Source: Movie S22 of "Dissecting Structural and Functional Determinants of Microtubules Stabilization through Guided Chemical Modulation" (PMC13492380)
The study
The authors make paclitaxel derivatives and test how microtubules stabilized with different drugs interact with motor proteins and with Tau, a neuronal microtubule-associated protein.

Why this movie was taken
It belongs to a cell-free series comparing Tau on differently stabilized microtubules. Unlabelled microtubules from porcine brain tubulin (2% biotinylated) are fixed to glass at room temperature. Purified Tau-mCherry (Tau441), most likely 10 nM, is added just after the first acquired frame. TIRF microscopy; orange is Tau-mCherry fluorescence, so microtubules are seen only through bound Tau. Single panel, one image every 7 s for about 4 min; the clock is printed, with the first usable frame at 21 s and the last at 3 min 58 s. Scale bar 5 µm.

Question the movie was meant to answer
How does Tau signal along these microtubules behave over time after Tau is added, and does it differ along or between microtubules?

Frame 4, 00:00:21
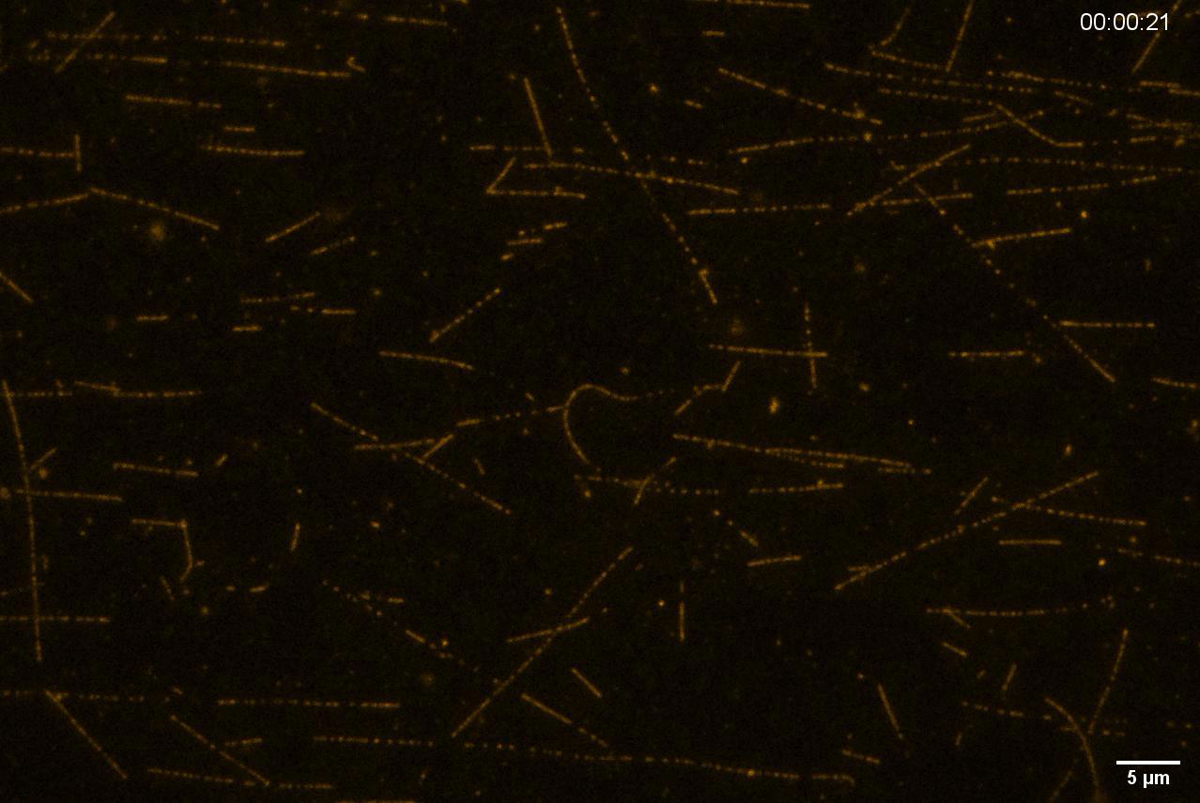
This is a two-protein system rebuilt outside the cell: drug-stabilized brain microtubules held on glass, and purified Tau-mCherry arriving from solution. Tau is a largely disordered neuronal protein. In other work, its repeat region binds along the ridges of protofilaments, helped by the acidic tubulin tails, and individual molecules exchange and diffuse. Tau can also bind cooperatively, forming dense patches ("envelopes") that favour a compacted lattice and hinder kinesin-1 and severing enzymes. Taxane-site drugs can change lattice spacing, so the experiment asks whether this drug's lattice lets Tau load evenly, form patches or bind poorly.

At 21 s Tau has already found the microtubules: dim but distinct filaments stand out throughout the field, so the first binding is already past. Tau is uneven along them. Many short microtubules carry nearly continuous signal, whereas several long ones carry rows of separate spots, and some shift between the two patterns along their length. The spots could be nascent Tau patches or local lattice differences, but coarse pixel sampling, or segments lifting away from the glass between attachments, could also contribute to the beading. Tau spots away from filaments are probably protein stuck to glass or small aggregates. One frame cannot show whether binding is still growing.

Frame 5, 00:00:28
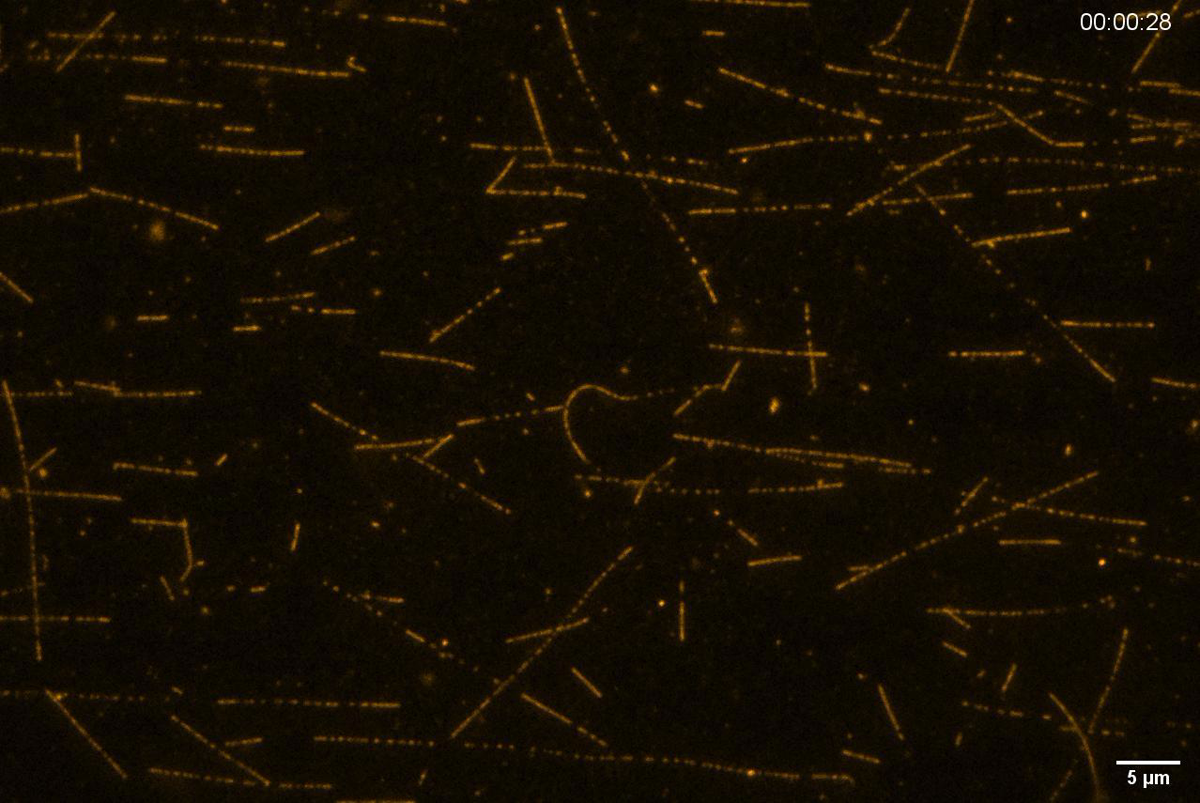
Tau is probably still loading onto the microtubules: over these 7 s the filaments gain roughly half again in signal while the glass between them rises only slightly, so the gain is bound protein rather than more free Tau in solution. One interval cannot exclude a small focus change, and later frames should show whether the rise continues.

The new Tau adds to the existing pattern. Nearly continuous microtubules stay continuous, and the long beaded ones keep their spots and gaps in the same places, with no patch visibly spreading into a gap. Individual Tau molecules may well be exchanging, but the places that hold more signal persist. That makes chance landing of a few molecules a weaker explanation for the beading. Many gaps are half a micrometre to 2 µm wide, too wide to come from pixel sampling. Fixed lattice differences, stable small Tau clusters and uneven contact with the glass remain possible, since each would also give stationary spots. An envelope growing from its edges is not seen so far.

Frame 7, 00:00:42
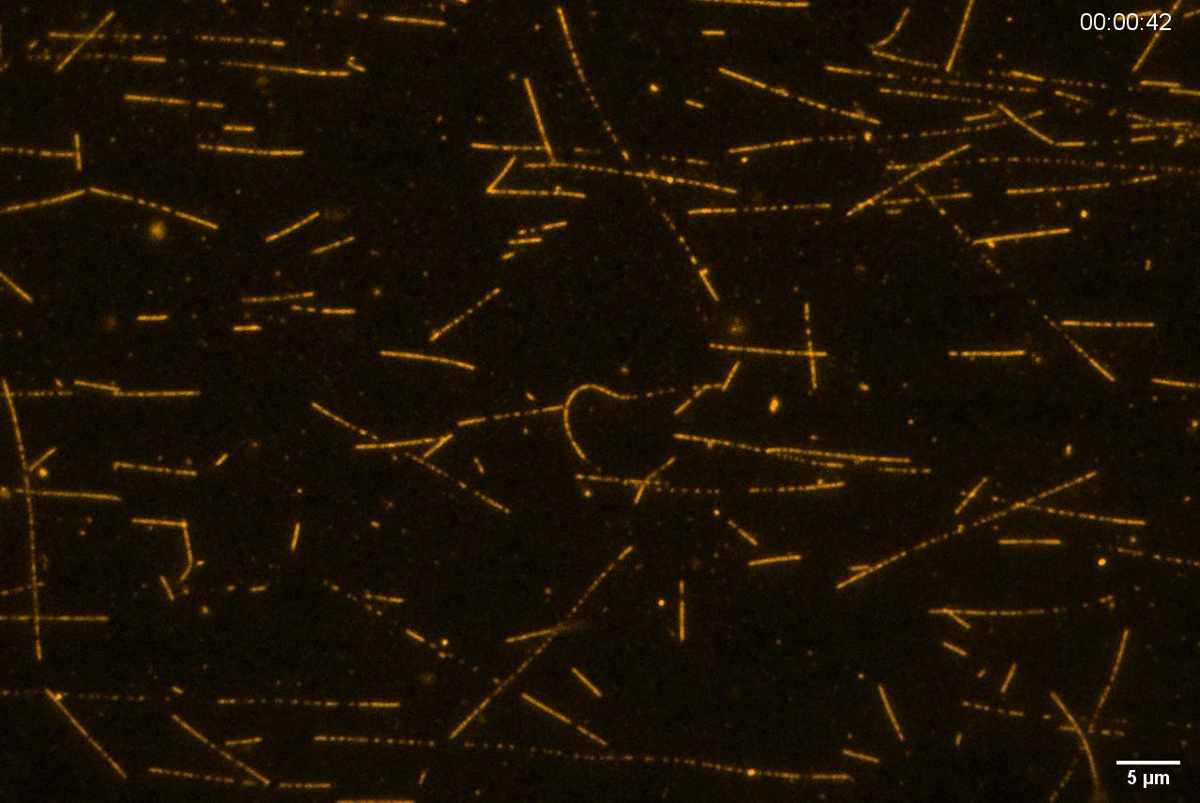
Tau is still accumulating on the microtubules, and binding has not reached a plateau by 42 s. Filaments brighten by nearly equal amounts over both 7 s steps, while the glass between them stays dark. Isolated Tau spots on the glass also brighten, more in the first step than in the second, as expected for Tau sticking to glass. At a concentration as low as 10 nM, slow binding and continued mixing of Tau into the chamber could both explain a rise lasting tens of seconds.

The new Tau reinforces existing differences. Nearly continuous microtubules gain the most obvious signal, whereas beaded stretches get brighter spots but keep their gaps. Some filaments still change abruptly from continuous to beaded along their length, and these boundaries do not visibly move. This fits loading onto regions already differing in lattice or in contact with the glass, but it does not argue against a spreading envelope: an edge advancing a few nanometres per second would move less than the optical resolution in 14 s. End-to-end or overlapping microtubules could also create such boundaries.

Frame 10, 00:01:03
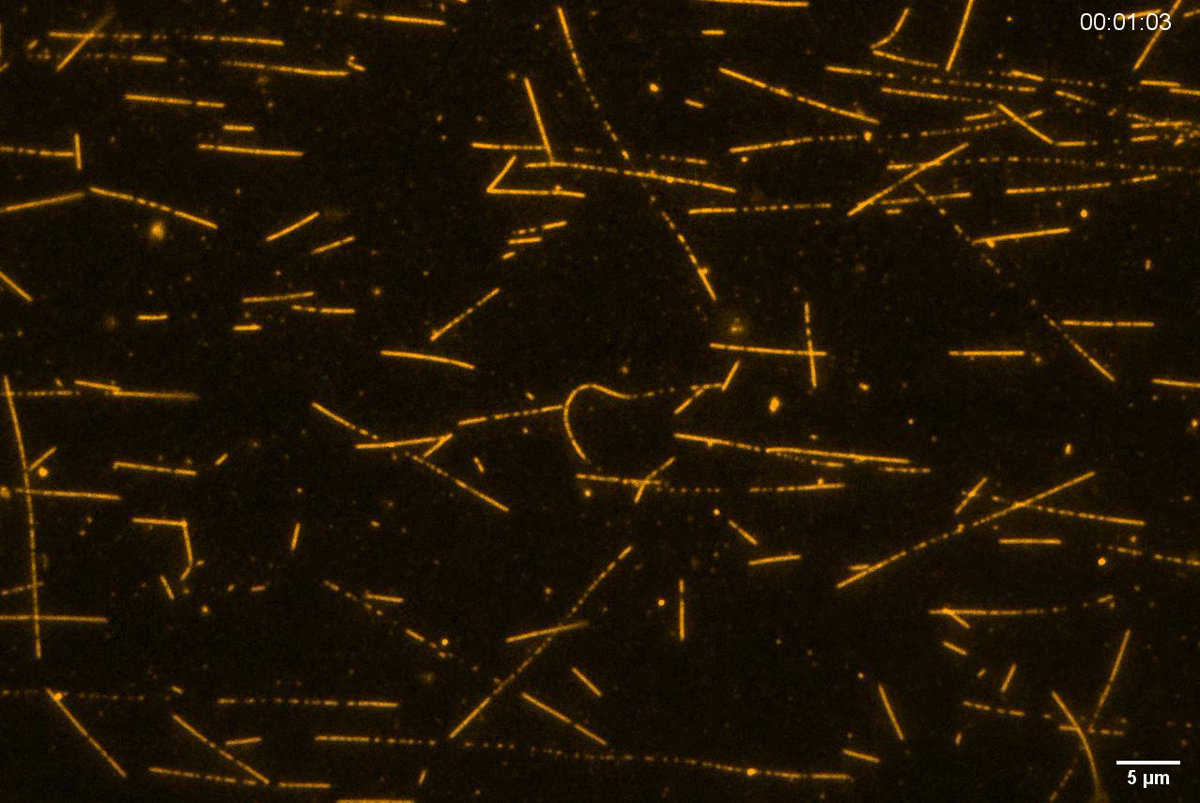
Tau keeps loading between 42 s and 1:03, and the main effect is to fill in stretches that already held it. Grainy microtubules become smoother, brighter lines, while most isolated spots on the glass change much less, so bound Tau explains this rise better than focus alone. Net binding still exceeds release.

Within beaded stretches, some spots now look like short dashes and the narrowest gaps are less distinct, as near the lower end of the long diagonal microtubule. This could be slight local growth of Tau clusters, or simply brighter neighbouring spots blurring together. Wider gaps persist and the continuous-to-beaded boundaries stay put, so no envelope is seen sweeping along a lattice.

The looped microtubule is nearly continuous around its bend but beaded along its straighter tail. Tau has been reported to favour curved lattices in other work, yet many straight microtubules here are equally filled, so curvature is not required. A few microtubule ends blur and sharpen, probably swaying off the glass, which supports uneven surface contact as one source of signal differences.

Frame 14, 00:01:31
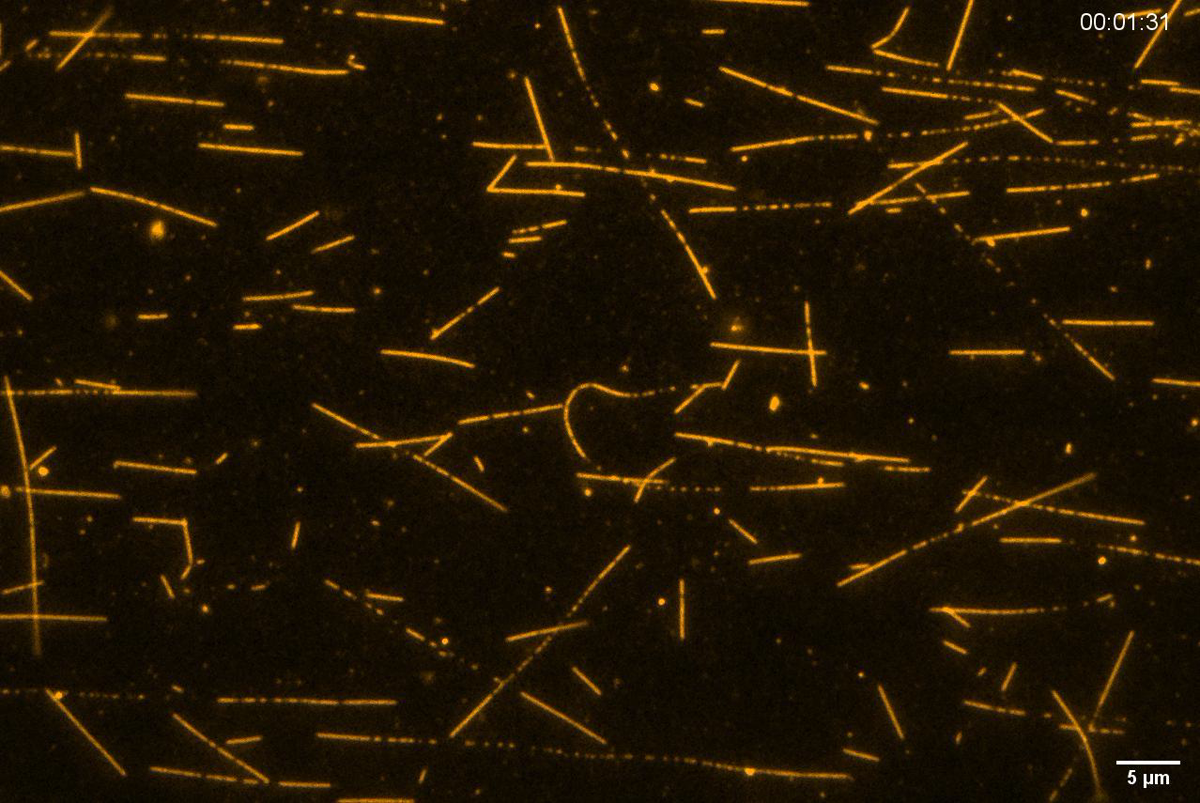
Tau is now filling gaps between neighbouring dense stretches, so its coverage is spreading along the lattice as well as intensifying. On the lower part of the long diagonal microtubule, separate dashes lengthen and join over these 28 s into a nearly unbroken line. The long upright microtubule at the left edge also closes nearly all its gaps. The long horizontal one crossing its top, beaded at 1:03, loses its narrowest gaps but stays broken in its middle. The glass in between stays dark.

This revises the earlier view that nothing spreads: Tau-rich stretches do extend on these filaments. Cooperative binding at patch edges, as in Tau envelopes, would explain this, but for the narrowest gaps slow independent filling or blur between brightening spots could look similar.

Tau does not fill every lattice. The sparse diagonal microtubule at upper right and the middle of the long one near the bottom keep well-separated spots. They began with rows of spots spaced much like those on the long diagonal, so a shortage of starting patches is unlikely to be the main reason. Their patches do not grow, which suggests a lattice less favourable for spreading.

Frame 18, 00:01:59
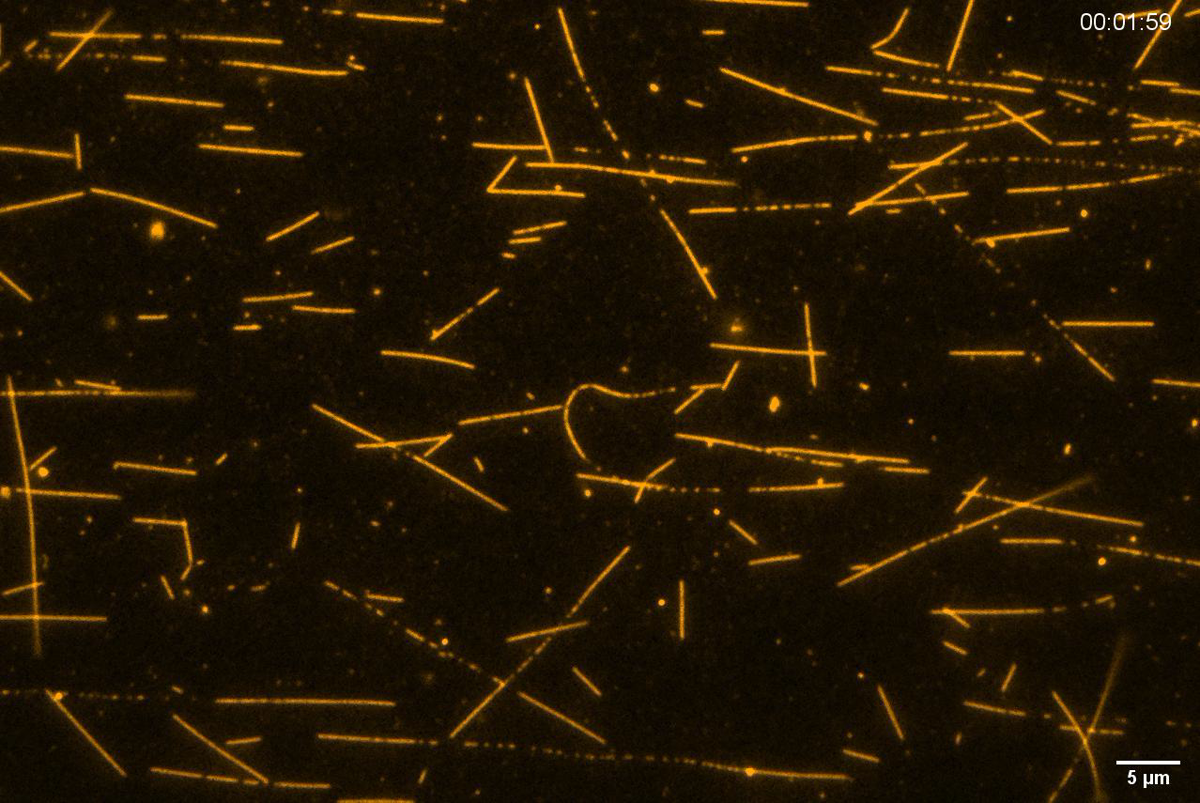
Tau keeps spreading along some microtubules while others barely change. On the looped microtubule, the first part of the tail beyond the bend becomes more continuous. On the long diagonal at top centre, the dense lower stretch becomes unbroken and the gaps above it narrow from their edges. The sparse diagonal at upper right begins to join dashes near its lower end, though breaks remain there, and its upper and middle parts keep separate spots. The difference in Tau binding therefore lies along this one microtubule, and it is not uniformly poor at binding Tau.

Lengthening of existing dashes is what growth from patch edges would give, but locally better binding remains possible. Gap width alone does not decide the outcome: gaps over a micrometre wide are shrinking on the long diagonal, while narrower ones on the beaded microtubule at upper right hold. The sparse middle of the long bottom microtubule likewise shows that 28 s of further Tau exposure does not convert every lattice.

Two free microtubule ends at lower right fade and blur late in the interval. They are probably swinging out of the thin TIRF illumination layer, so this need not mean Tau is leaving.

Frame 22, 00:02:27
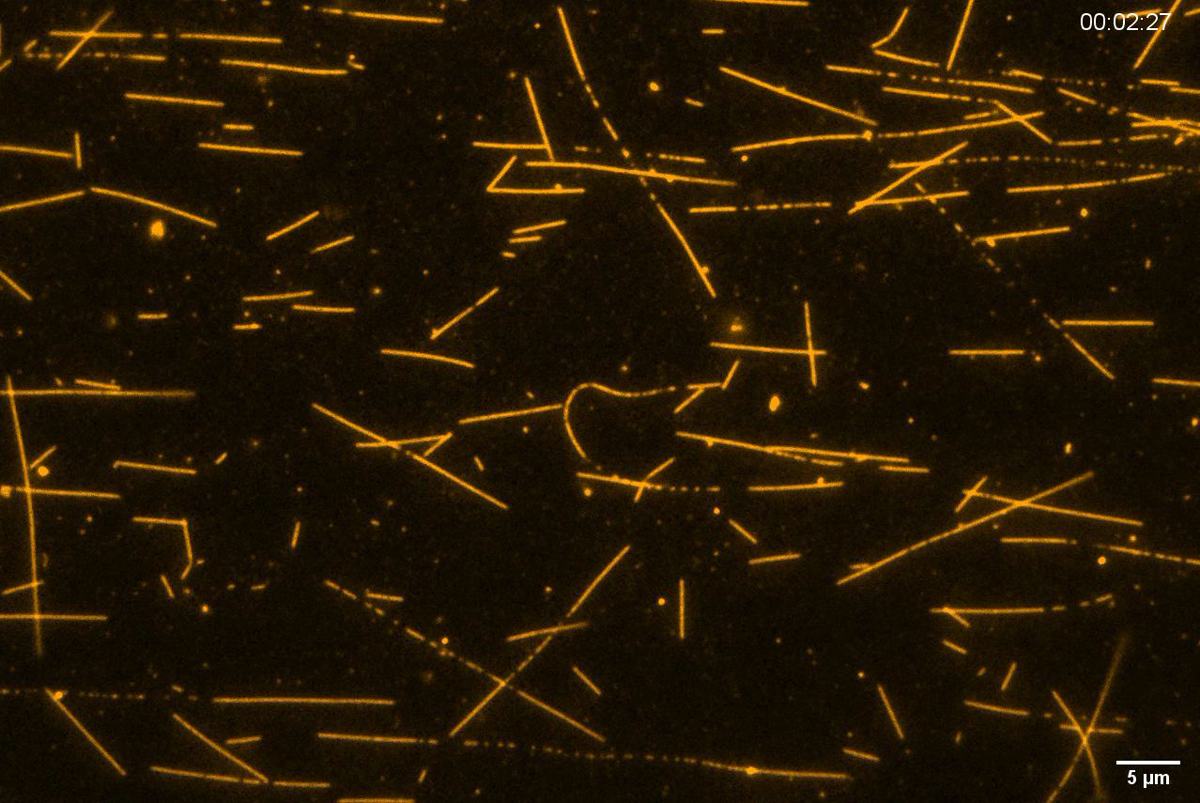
Tau loading has slowed on the lattice that is already covered, and the clearest remaining change is patches lengthening into bare gaps. The long diagonal microtubule at top centre extends its dense lower part toward the crossing point, and most gaps above the crossing narrow. The lower of the crossing diagonals narrows the break just beyond its crossing to a small notch. At upper right, the last breaks within the lower end of the sparse diagonal close by about 2:13, while the dashes just above stay separate. Already continuous microtubules brighten little, suggesting that these stretches are nearing a binding plateau.

Long beaded regions, including the middle of the bottom microtubule and the beaded one at upper right, keep their spots and gaps although many of those gaps are a micrometre or less. Tau therefore extends on particular stretches rather than wherever patches are close, consistent with cooperative growth at patch edges on a lattice that varies in how readily it lets Tau spread.

One faded free end at lower right returns sharp and bright by 2:13, which supports swinging out of the TIRF layer rather than Tau loss.

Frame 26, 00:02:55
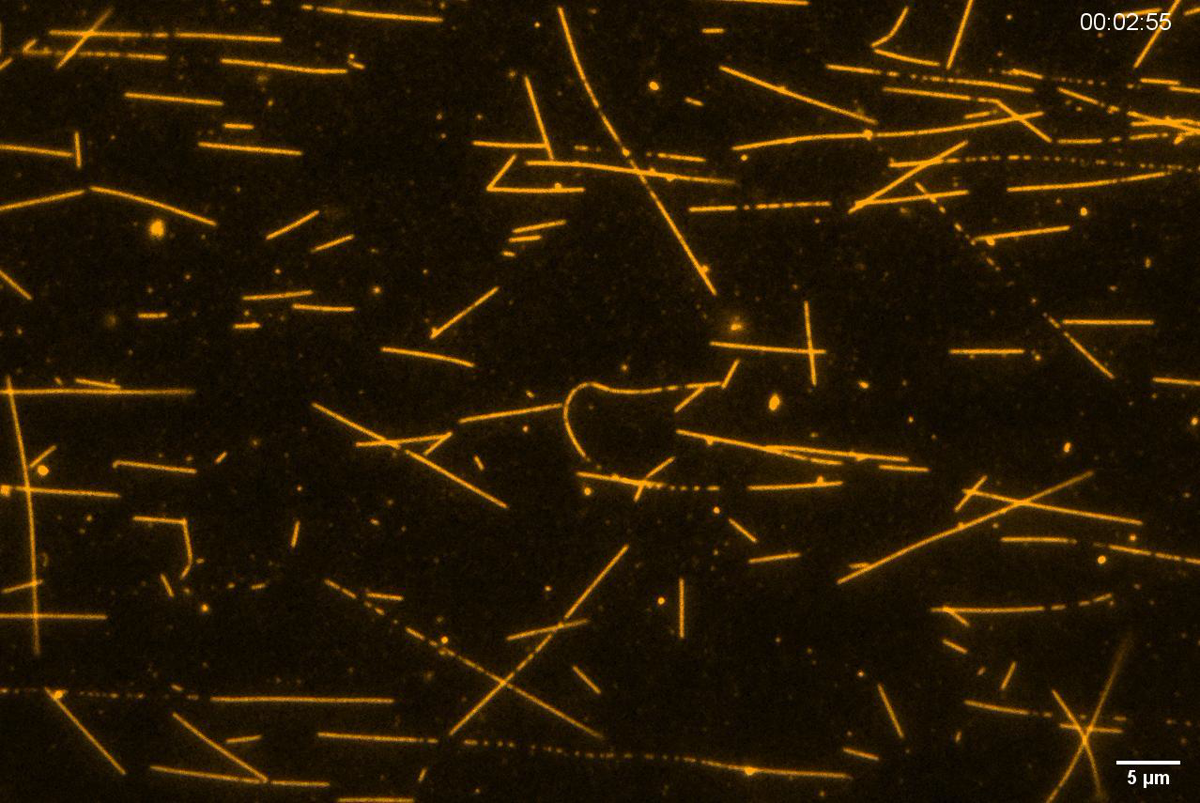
Tau is completing its coverage of some microtubules while sparsely occupied lattice stays sparse. The clearest case is the long diagonal microtubule at top centre: dashes lengthen step by step on both sides of its crossing, so that by 2:55 about nine tenths of it is covered and only a few breaks under a micrometre wide remain. To the right, the stretch beyond the bright spot on the long curved microtubule also fills, as do most of the gaps in the looped microtubule's tail.

Several gaps on the diagonal were still about a micrometre wide at 2:27, so blur between brightening spots cannot explain their loss. Their centres stay close to background until the advancing edges reach them and then brighten within a few frames. That order fits Tau adding cooperatively at patch edges, at roughly 5–10 nm per second per edge, and argues against slow independent binding throughout the gap.

The upper and middle parts of the sparse upper-right diagonal and much of the long bottom microtubule's middle remain spotted. Patches are present there but hardly lengthen, so a lattice less favourable for spreading is more likely than a lack of starting patches.

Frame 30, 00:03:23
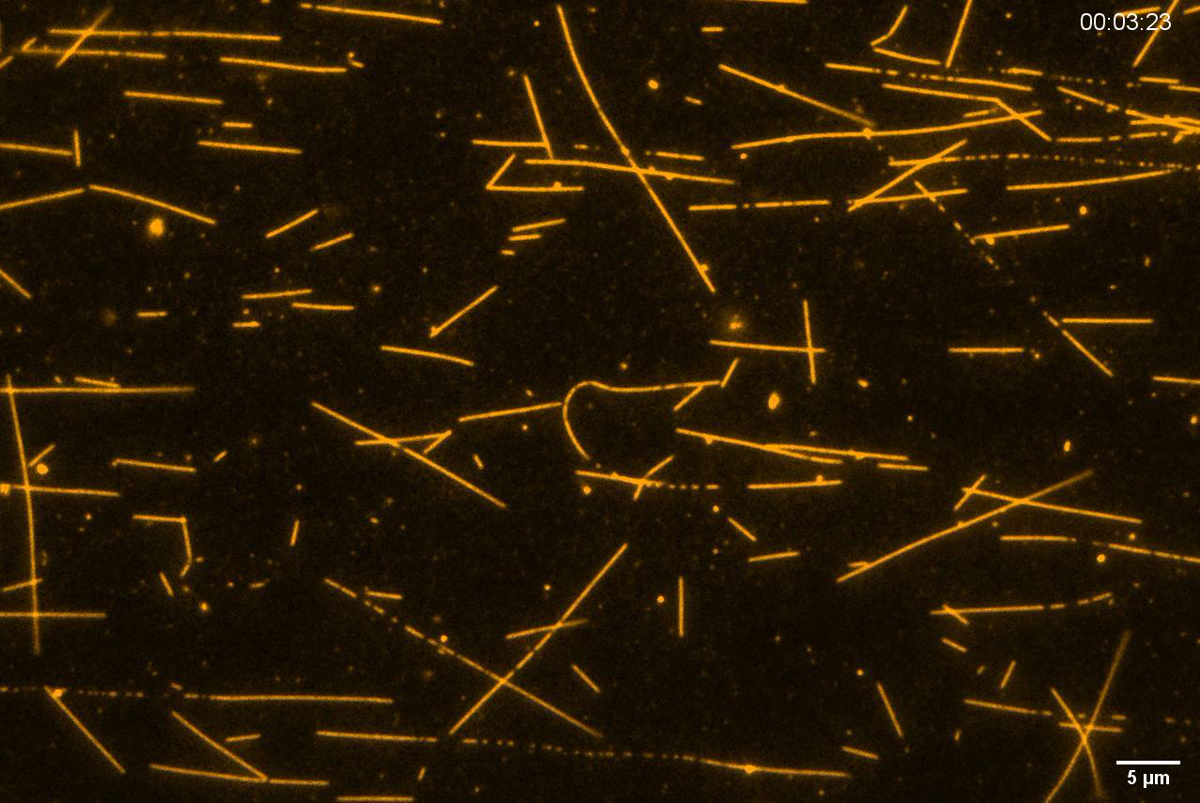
Tau keeps closing the last gaps on lattice that is already mostly covered, while sparse lattice still resists filling. The tail of the looped microtubule shows this best: two breaks remain in its outer part at 2:55, they shrink over successive frames, and the tail is almost continuous by 3:23. The long diagonal at top centre also loses its remaining breaks on both sides of the crossing.

These gaps narrow from their edges, and on the diagonal their centres brighten last, again fitting cooperative addition at patch edges better than independent binding within the gap. Being close to other patches does not guarantee closure: the dashed horizontal microtubule just right of this diagonal keeps its main break, with a spot inside it. Local lattice state may therefore matter too. The middle of the bottom microtubule and much of the upper-right diagonal remain spotted.

Already continuous microtubules brighten little, so they remain near plateau. The blurred free end at lower right sharpens again, as expected if it swings back toward the glass.

